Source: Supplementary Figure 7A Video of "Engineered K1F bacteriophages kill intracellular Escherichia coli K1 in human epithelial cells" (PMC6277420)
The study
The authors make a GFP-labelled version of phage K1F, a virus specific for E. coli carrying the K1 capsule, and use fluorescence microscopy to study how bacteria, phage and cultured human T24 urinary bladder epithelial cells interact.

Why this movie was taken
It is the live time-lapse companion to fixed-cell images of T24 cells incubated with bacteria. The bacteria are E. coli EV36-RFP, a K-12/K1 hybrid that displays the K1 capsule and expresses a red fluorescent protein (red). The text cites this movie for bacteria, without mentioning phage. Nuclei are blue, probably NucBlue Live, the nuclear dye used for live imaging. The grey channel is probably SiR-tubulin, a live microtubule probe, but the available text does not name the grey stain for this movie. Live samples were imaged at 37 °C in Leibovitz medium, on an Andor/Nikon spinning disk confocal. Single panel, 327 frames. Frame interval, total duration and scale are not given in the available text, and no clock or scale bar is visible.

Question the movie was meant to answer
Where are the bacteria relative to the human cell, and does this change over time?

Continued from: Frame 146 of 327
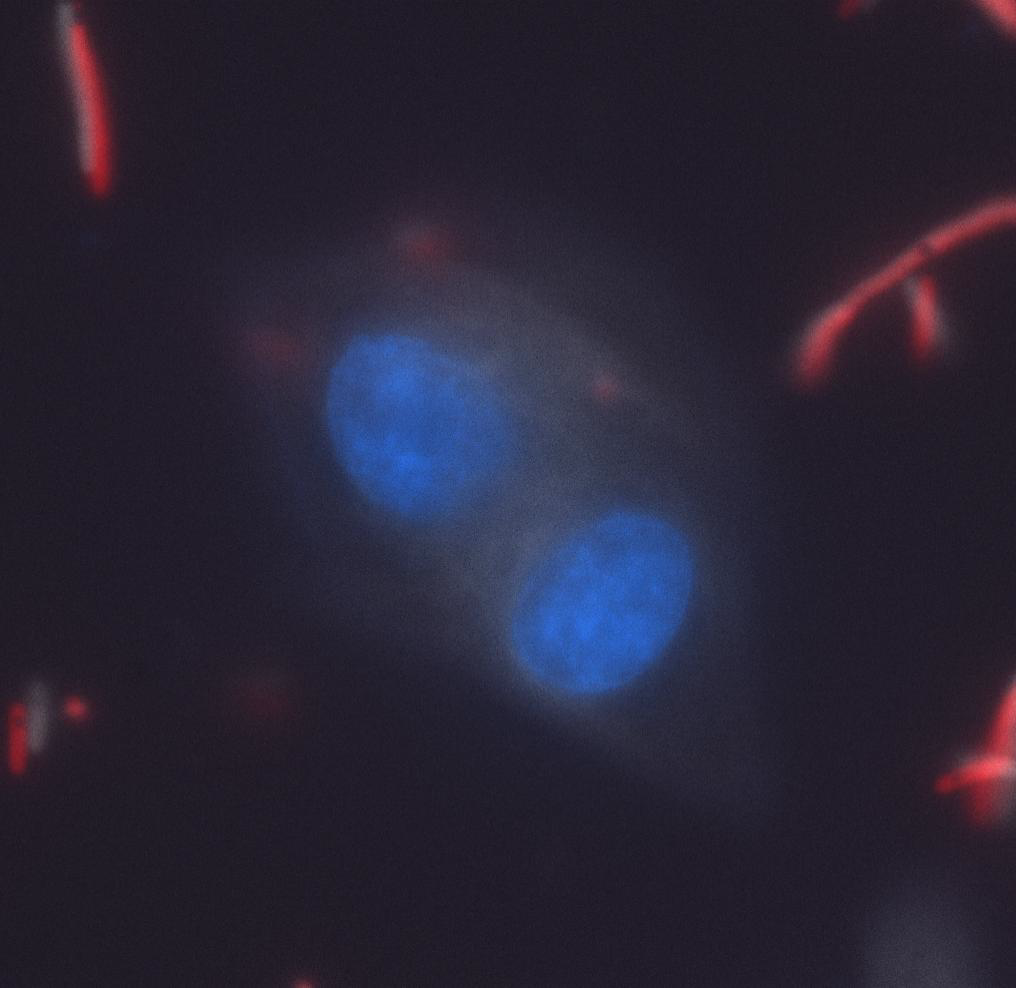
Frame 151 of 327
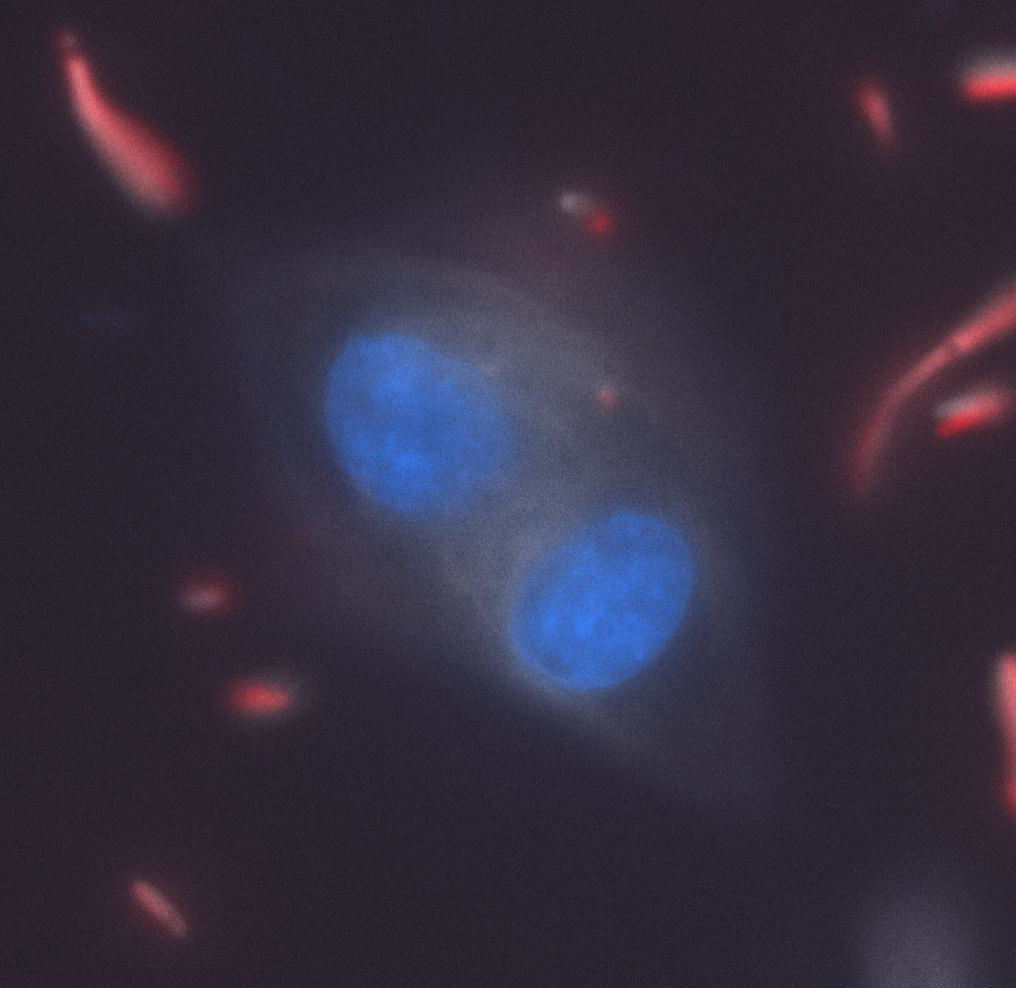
The short rod parts from the long filament, so their association was transient. It briefly projects from the filament near the mid-length gap again, then swings away, leaving clear medium between them as it turns. No link is visible, which favours weak sticking or shared fluid motion over firm attachment. The filament bends into a stronger arc and its near end swings along the host side, still short of the T24 cell, before blurring as it tilts in depth. Its two halves stay aligned across the gap, again fitting a chain or unfinished division.

Of the blurred bacteria over the upper host margin, one fades from view while another haze shifts along the edge and persists. A compact one, possibly from that group, sharpens just outside the cell with its two channels offset. This supports the view that they were moving, not attached. On the opposite side short rods drift in from the medium, turning separately, so uniform flow alone is unlikely; none reaches the host.

The cytoplasmic RFP spot holds its place near the uncondensed nuclei, still internalised or surface-bound.

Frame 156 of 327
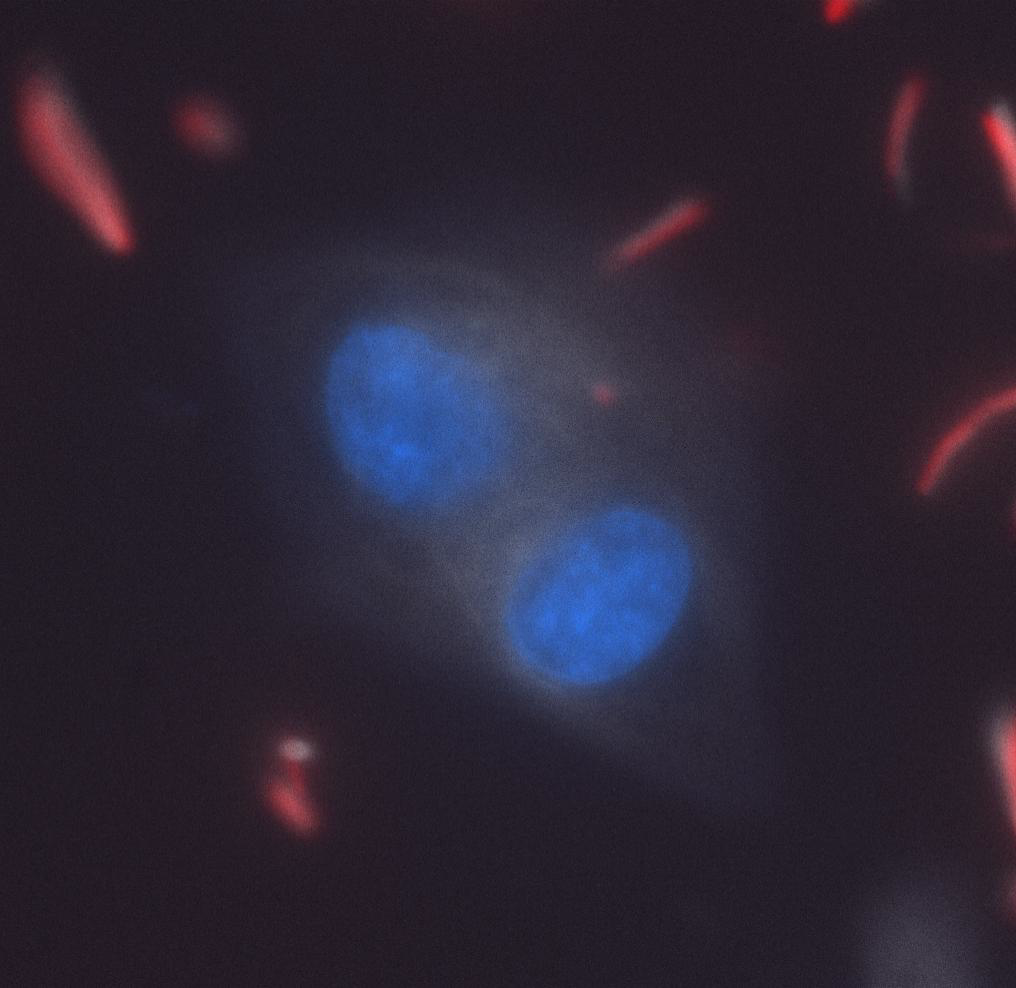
The bacteria at the T24 cell's upper margin keep changing depth without being captured. A blurred rod there sharpens and swings nearly a quarter turn, ending with one end beside the faint host edge. It was probably the haze already present at frame 151, so it had been out of focus rather than absent. Meanwhile the compact bacterium slides along outside the cell, turns back toward it and fades into blur near the edge. Loss of focus is likelier than entry, since no new RFP spot appears in the cytoplasm.

The long filament's near end sharpens as the filament withdraws, bending more strongly and widening its distance from the host; the short rod drifts out beside it. On the other side, two short rods converge and may meet, though their offset channels make contact uncertain.

The cytoplasmic RFP spot hardly moves while the uncondensed nuclei slide a little, consistent with host association.

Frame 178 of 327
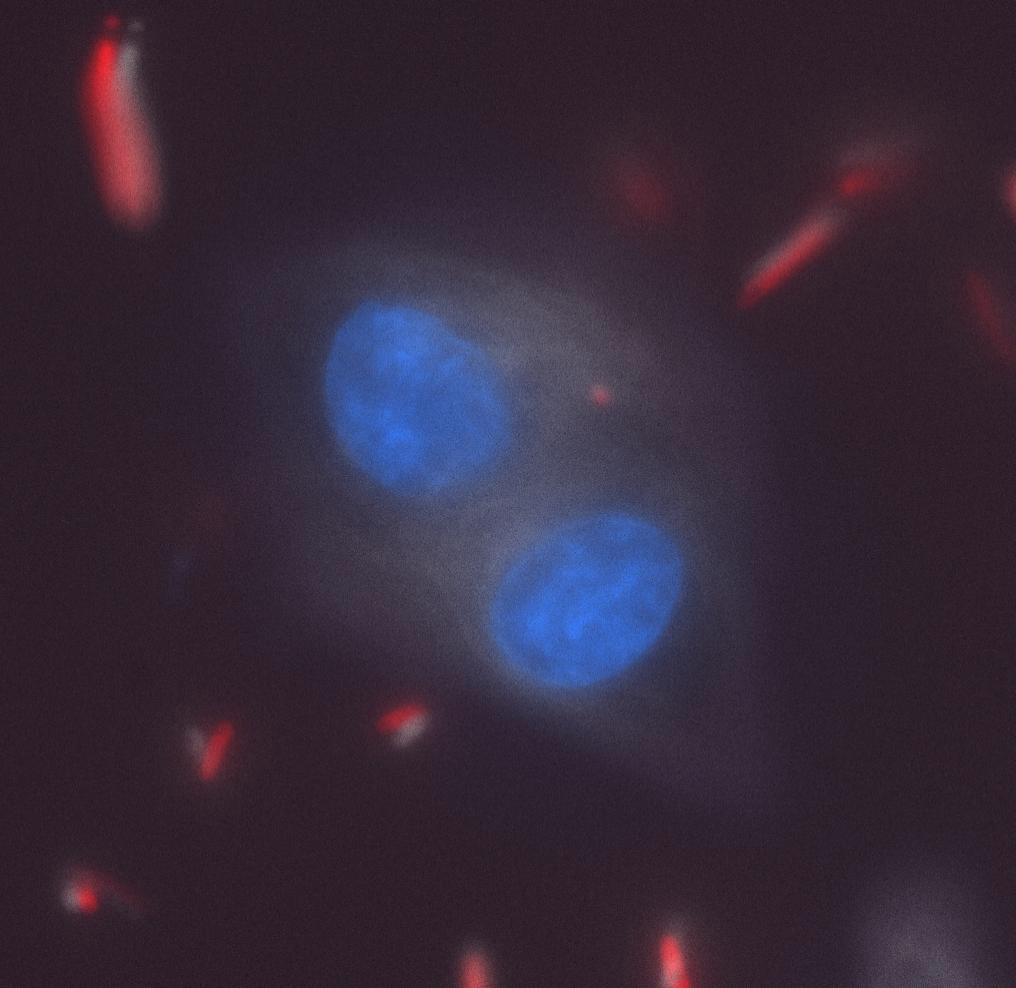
The T24 cell's interior shifts: its two nuclei reposition gradually relative to each other, one outward and one sideways, so that the line joining them turns by about 5°, while the blurred distant cell hardly moves. Stage drift would move both cells together, so slow nuclear positioning by the cytoskeleton or gentle cell shape change is likelier. The nuclei remain uncondensed. The RFP spot stays nearly still rather than following either nucleus, which still fits material held in or on the host.

Free bacteria continue to pass without capture. The curved filament leaves the field. A rod, probably the same from about frame 167, lingers outside the upper edge and swings without closing the gap. A compact bacterium sharpens, passes along the host flank and is lost from view. Faint RFP haze crosses the opposite margin, probably bacteria out of focus. Another long rod flexes into a shallow S while hovering near the far upper edge, showing bending, not adhesion.

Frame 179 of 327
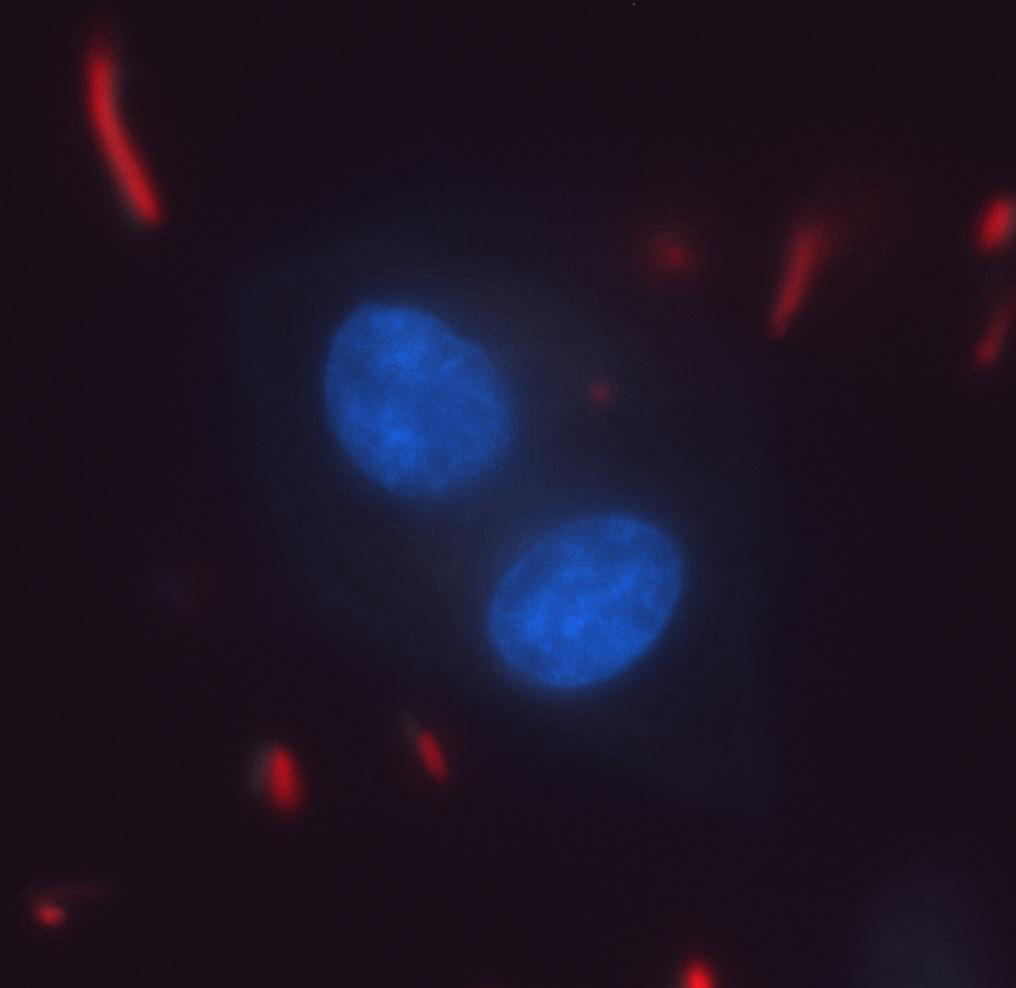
The T24 cell keeps its organisation in this single step while the free bacteria reorient around it. The probable tubulin signal almost vanishes, but the grey bacterial ghosts and the surrounding medium darken with it and the nuclei stay equally sharp, so this is a channel-wide brightness change, not microtubule disassembly. It also shows that dimming can hide the tubulin haze without a focus shift, which weakens my reliance on focus for earlier fading.

The short rod nearest the lower host edge swings steeply and moves slightly away, while its neighbour shifts toward it. The rod outside the opposite flank also pivots. A blurred bacterium moves closer to the upper margin, without evidence of contact, and the long rod sharpens into a single gentle bend. Such different movements fit independent tumbling in fluid better than uniform drift.

Against this, the cytoplasmic RFP spot barely moves, so it remains host-associated, whether internalised or surface-bound.

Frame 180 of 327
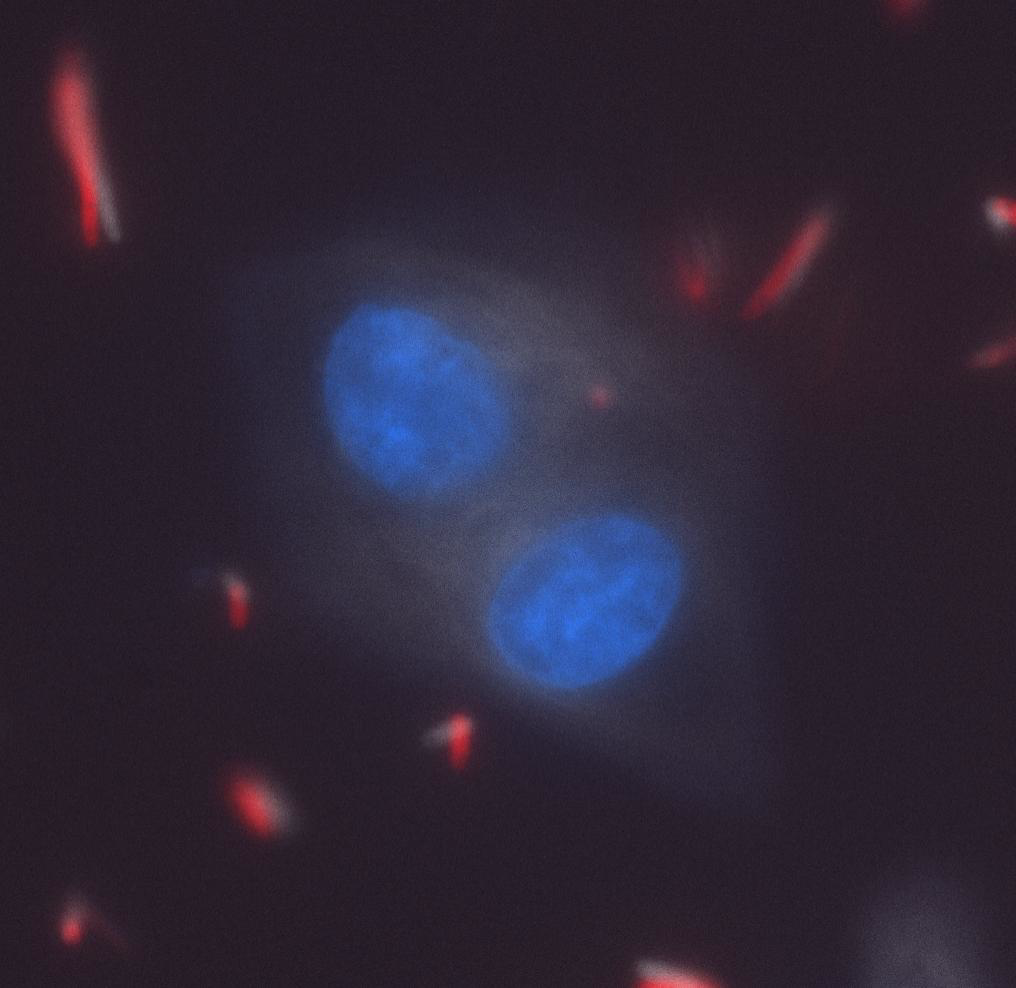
The T24 cell's microtubule network is probably intact. The tubulin haze and faint curved fibres around the nuclei return in one step, together with the bacterial ghosts and the medium background, which confirms that the loss at frame 179 was a channel brightness change and not depolymerisation.

The free bacteria keep tumbling fast. The short rod below the host moves up close to its edge, and its grey ghost lies at a steep angle to its RFP image, so it probably rotated between the two exposures and is not firmly stuck. Its neighbour moves away. Another short rod sharpens beside the host flank, perhaps the faint haze seen there before, but remains outside. The long rod straightens and swings, its two images splitting mainly at the end nearer the host, which suggests pivoting or flexing.

The cytoplasmic RFP spot holds its place with no clearly displaced ghost. That supports its being held by the host, but does not distinguish uptake from surface binding.

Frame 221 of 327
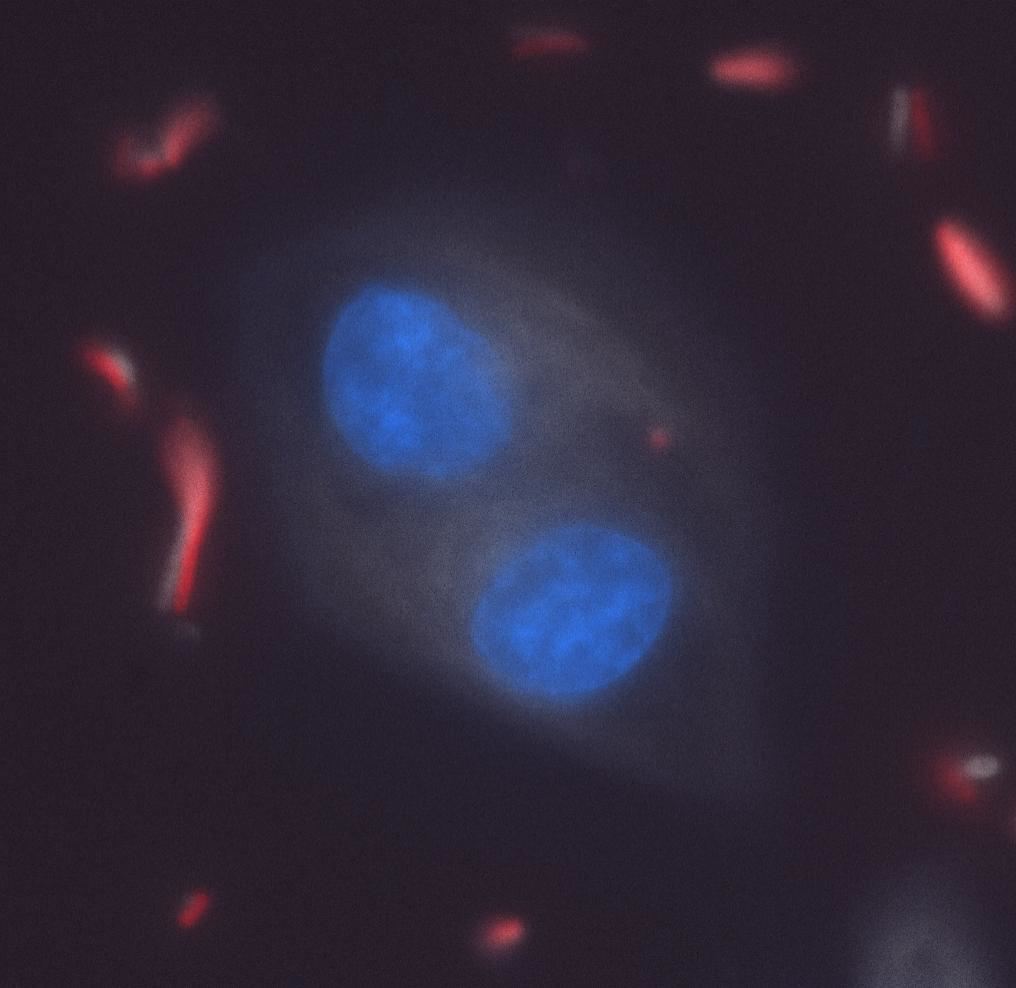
The host-associated RFP spot makes a long, fast move: it creeps at first, then between about frames 207 and 221 travels more than a quarter of a nuclear length toward the T24 cell edge. This takes it away from the upper nucleus but leaves it about as far from the lower one. It ends at the tip of the arc of probable tubulin fibres, just inside the edge. It is blurred for much of the run and sharpens near its end, so it probably changes depth too. The distant cell holds still, ruling out stage drift. This strengthens the case for a vesicle carried along microtubules, although surface-bound cargo drawn along by the cortex would look similar. The nuclei also move slightly apart and the line joining them turns by about 6°, so cytoplasmic rearrangement may contribute, but it is too slow to account for the run.

Free bacteria remain uncaptured. The long rod swings down the host flank and its blurred end nears the faint margin at frame 214, but by frame 221 clear medium separates them. A tiny RFP body accompanies its tip at times, perhaps a minicell or bleb, showing that small RFP particles exist and keeping the debris reading of the host spot alive. Two rods beside the opposite flank lie parallel, then angled, and later separate. The short rod near the lower edge leaves, confirming that it was not stuck.

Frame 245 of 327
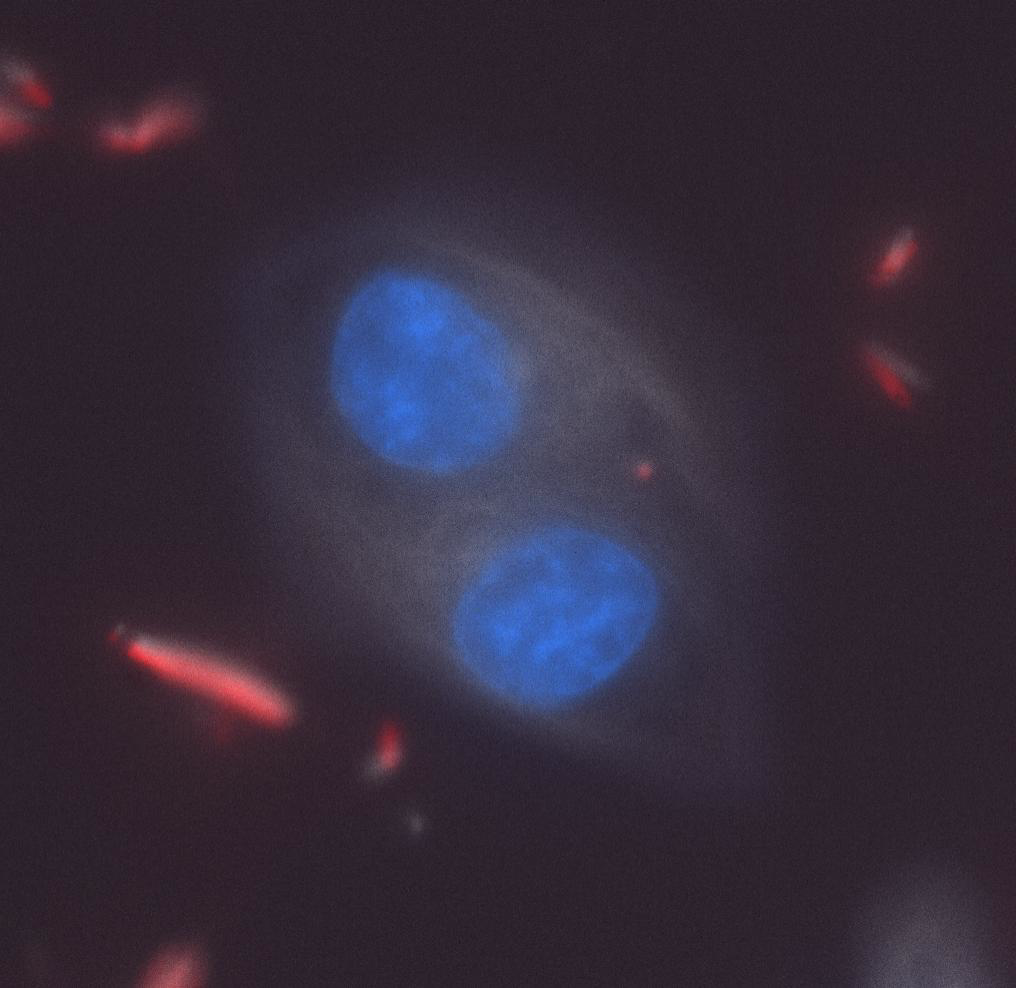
The host-associated RFP spot changes course: between frames 222 and 225 it leaves the fibre arc and steps inward and toward the lower nucleus, while the nuclei hold still. It regains its earlier distance from the T24 cell edge but does not retrace its path, ending farther along the cell. Stage drift or carriage by the nuclei fits this quick step poorly. Elsewhere, vesicles pulled by opposing kinesin and dynein motors switch direction like this, so the inward move modestly supports uptake; surface attachment remains possible. Afterwards the spot wobbles and creeps on the way the nuclei are turning: they slide in opposite directions, at nearly constant separation, and the line joining them turns by about 6°. The probable tubulin arc persists.

Beside the opposite flank, the long rod swings from upright to nearly lengthwise with its tiny RFP body staying at one tip, which favours a tethered polar bleb or unreleased minicell over an occasional companion. A shorter rod crosses alongside it, blurred, then is gone. A kinked rod outside the upper flank hardly moves, perhaps stuck to the coverslip, so steadiness alone does not prove host attachment. Another short rod nears the lower host edge, and hazy RFP at the margins clears without a new cytoplasmic spot.

